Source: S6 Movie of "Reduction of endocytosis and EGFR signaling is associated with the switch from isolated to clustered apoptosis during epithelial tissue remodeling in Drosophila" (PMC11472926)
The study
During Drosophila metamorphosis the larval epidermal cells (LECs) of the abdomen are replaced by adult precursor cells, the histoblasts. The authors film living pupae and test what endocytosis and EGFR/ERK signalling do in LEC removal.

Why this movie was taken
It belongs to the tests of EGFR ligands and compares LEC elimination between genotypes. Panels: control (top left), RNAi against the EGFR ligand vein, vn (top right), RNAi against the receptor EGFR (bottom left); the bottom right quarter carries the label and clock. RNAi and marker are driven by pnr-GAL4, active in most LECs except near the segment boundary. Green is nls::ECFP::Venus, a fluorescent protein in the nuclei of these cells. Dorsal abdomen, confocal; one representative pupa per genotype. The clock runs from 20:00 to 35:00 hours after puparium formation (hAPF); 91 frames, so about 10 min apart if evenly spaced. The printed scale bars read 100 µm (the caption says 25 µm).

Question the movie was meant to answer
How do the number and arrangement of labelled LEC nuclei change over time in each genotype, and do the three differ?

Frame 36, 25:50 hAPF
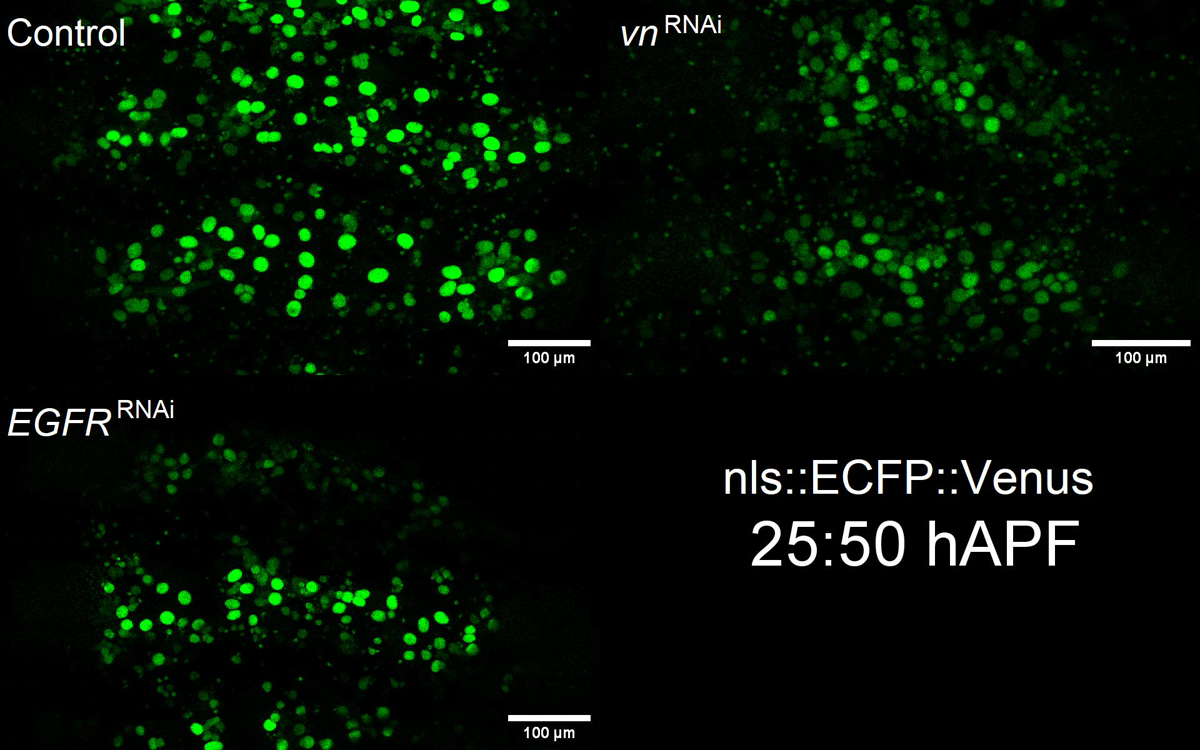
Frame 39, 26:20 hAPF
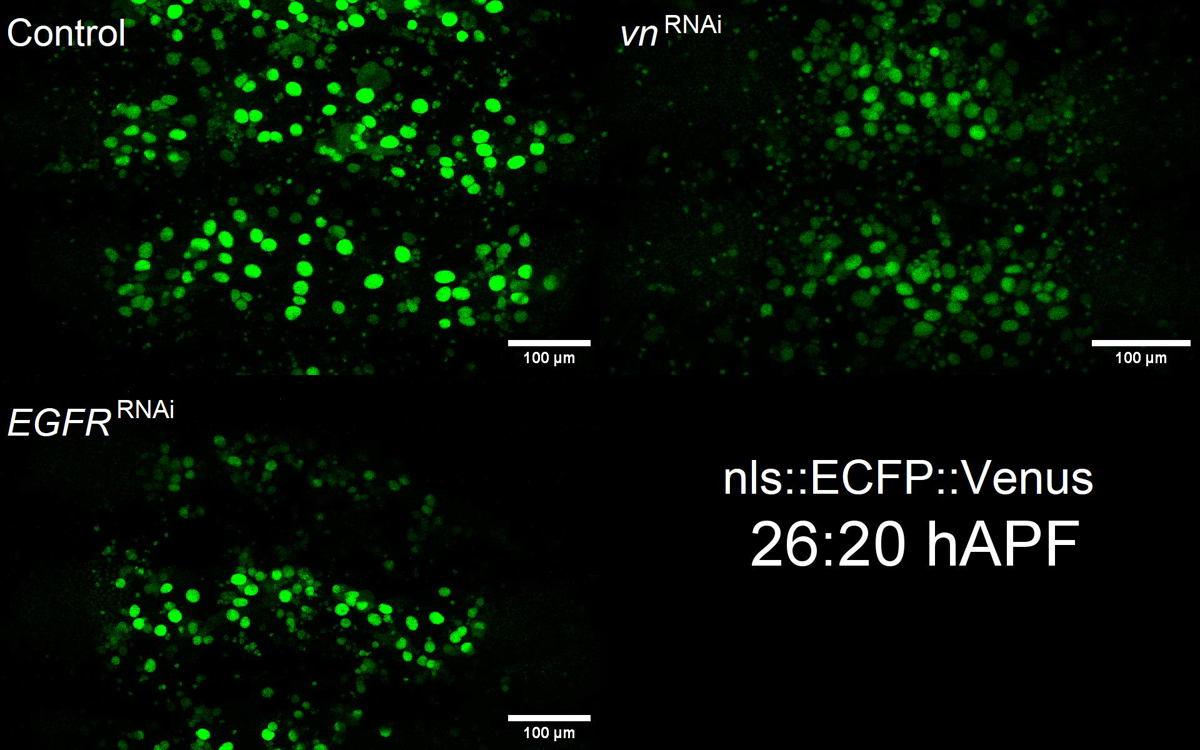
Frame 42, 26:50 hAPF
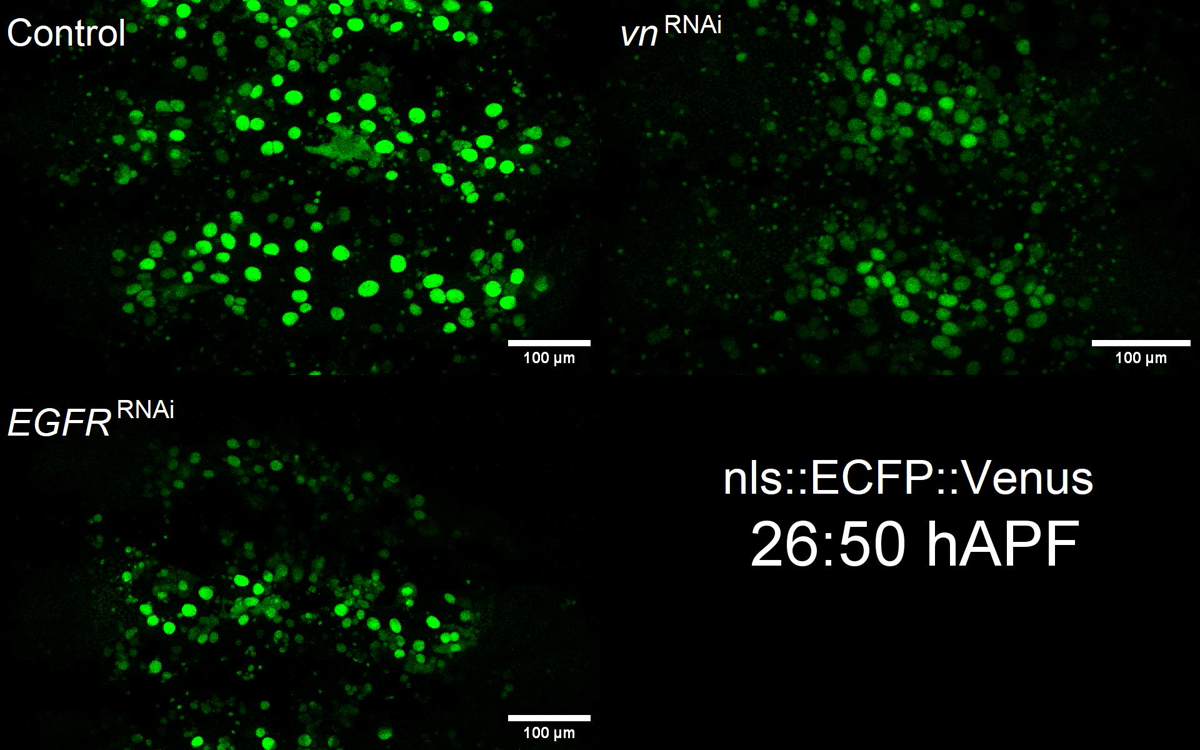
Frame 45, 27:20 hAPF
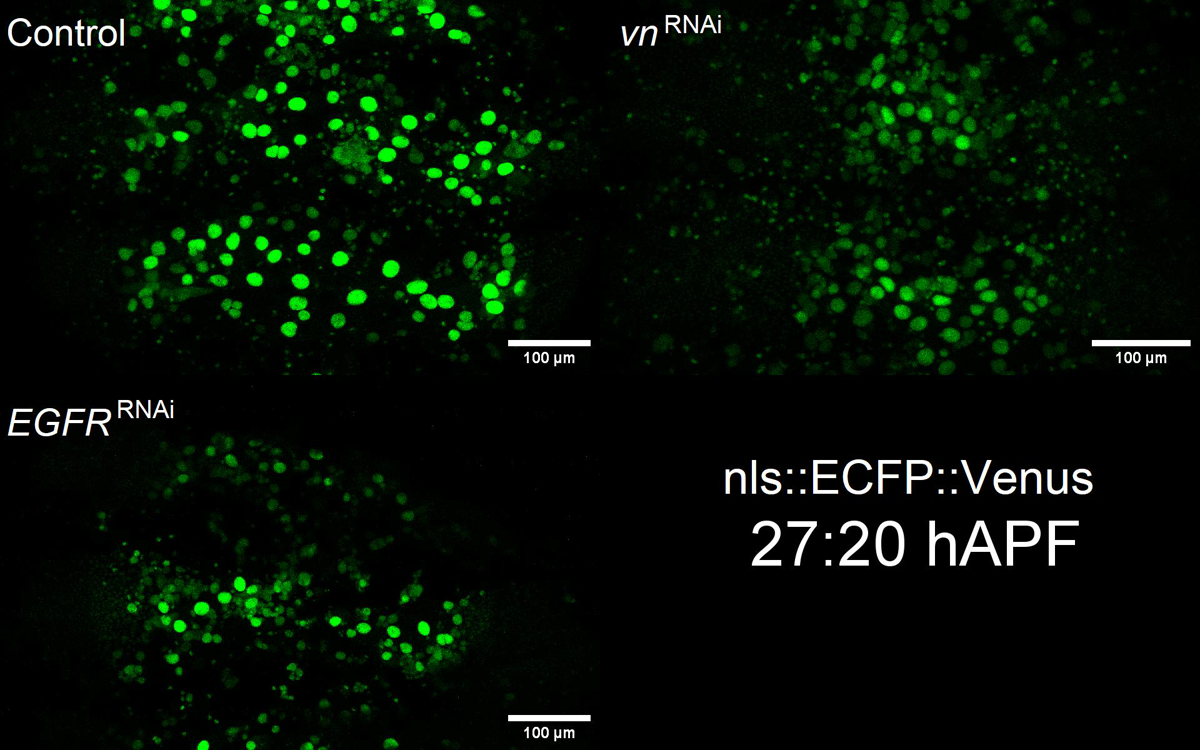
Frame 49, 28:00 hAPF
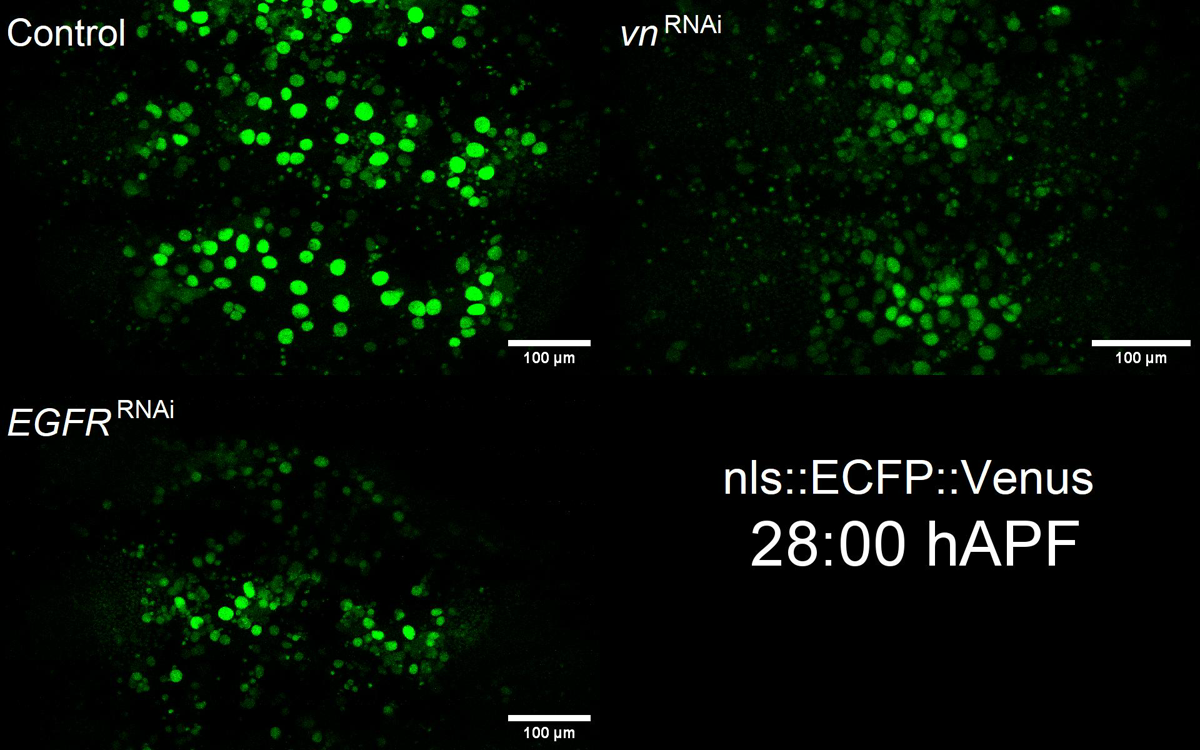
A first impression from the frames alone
Six crowded LEC nuclei break down together inside one continuous haze. Frames: two short rows of nuclei press together by about 26:00. From 26:10 one haze surrounds them all, by 26:20-26:50 the nuclei lose their outlines together, and a single large patch then rounds, turns granular and loosens by 28:00. Most other control cells leak marker and fragment singly, with intact neighbours. Inference: the nuclei may have shared one cytoplasm (a fused, multinucleate LEC dying as a unit), or several adjacent cells died in synchrony. Background: larval epidermal cells can fuse during wound healing, so fusion is plausible, but the background does not describe it for LEC removal.

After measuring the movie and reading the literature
Six crowded larval skin nuclei dissolve together
In one normal fly pupa, six of six crowded larval skin nuclei lose their label within about 40 minutes into one merged patch; the authors already show this event as a cluster of dying cells, and whether the nuclei shared one cell body is untested.

The tests that would decide whether these nuclei shared one cell, a membrane marker and a test of cytoplasmic exchange in the same group, do not exist for this event and cannot be run on the movie.

What is seen is solid but is one event. In the control panel two rows of three larval epidermal nuclei press together by frame 36, haze appears at 37-38, outlines vanish by 42, and a granular patch disperses by about 50. No splice explains it. S1 Movie shows the same event, matched by geometry and clock, with the six nuclei circled. Six of six lose label, from 184-241 to 91-127 in about 40 minutes, with the left row 10-20 minutes ahead.

The first reader's 'one haze surrounds them all from 26:10' needs narrowing. Four of four points between and beside the rows brighten together while nuclei are still bright. But at first the haze lies beside the vertical row, with little around the left row. A line between the rows drops to 38 beside the left row at frame 39, and shallow dips remain at 40-41. The patch is clearly merged only from about frame 40. That fits separate cells, or membranes failing during death, at least as well as a pre-existing shared cytoplasm.

Other evidence is mixed. The group was crowded at 20:00 (five of six below the 10th percentile of fifth-neighbour distance), less so at frame 20 (three of six). One neighbouring pair dying slightly apart kept a dark seam, but stagger could cause that. Nuclear miniCic is alike in the six, yet also in a scattered EGFR-knockdown group, so it does not test fusion. Haze area is several times two smaller hazes, which either reading predicts.

The source already reports the event as clustered apoptosis: S1 Movie and, matched by eye, Fig 4B and S5A. Clusters are defined by nuclear breakdown. The one published membrane view, EGFR RNAi, has a junction inside the outline, against fusion in that case. A control membrane figure in the rebuttal could not be seen. Figs 1-3 and 5, S1-S4 and S6 Figs and rebuttal s015 were not opened.

Epidermal fusion is known around pupal notum wounds (PMC13597085, opened) and larval wounds (abstract). I found no report of it in normal larval cell removal in a limited search.

Verdict: observation confirmed and already in the source; the cause of the synchrony is untested here; fusion before death stays possible for this one group, about 30%.

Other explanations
1. Separate or partly separate cells dying in near synchrony (source's reading): about 60%. For: early dip, uneven haze, lead of one row, S5C junction. Against: patch later merges with only shallow dips.
2. One or a few multinucleate LECs fused before death: about 30%. For: haze in nucleus-free space, chains, early crowding. Against: the same dips and lead; no membrane data.
3. Membranes fail or fuse only during dying: about 10%. The authors report nuclear breakdown concurrent with plasma membrane breakdown/compartmentalisation. It fits a haze that is first partial, then merged.
4. Projection overlap, focus, bleaching or saturation as the whole cause: under 3%, outside this split. Survivors stay bright and there is no splice.

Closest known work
Nearest, opened: PMC11472926, same event, called clustered apoptosis; left over is only the untested question of shared cytoplasm.
PMC13597085 (opened, passages): pupal epithelial cells form syncytia around wounds; differs in notum, wounding and repair.
PMC3314956 (opened, word search): LEC migration; no passage on fusion or multinucleate cells.
PMC479041 (abstract only): larval epidermal cells fuse around wounds.
PMC13615693 (abstract only): Hippo and timing of LEC clearance.
Wang 2015 and Kakanj 2022: seen only as citations inside PMC13597085.

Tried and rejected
Backward tracking lost one of six nuclei; early positions were hand-placed. Circle detection in S2 failed, replaced by hand coordinates. miniCic similarity as a fusion test was rejected: six-nucleus CV 3.5-10.5% against 32-38% in 5-8 survivors, but the scattered EGFR RNAi group of seven is also more uniform than survivors (12.9% against 25.2%, P 0.0006) and shi-TS is marginal (12.5% against 31.1%, P 0.07). Green CV was uninformative (5-12% against 5-10%). Haze area cannot separate fused from adjacent cells. My first draft called the haze continuous with no visible seam; the profiles in a check do not support that for frames 38-39, so the fusion probability was lowered from 0.42 to 0.3.

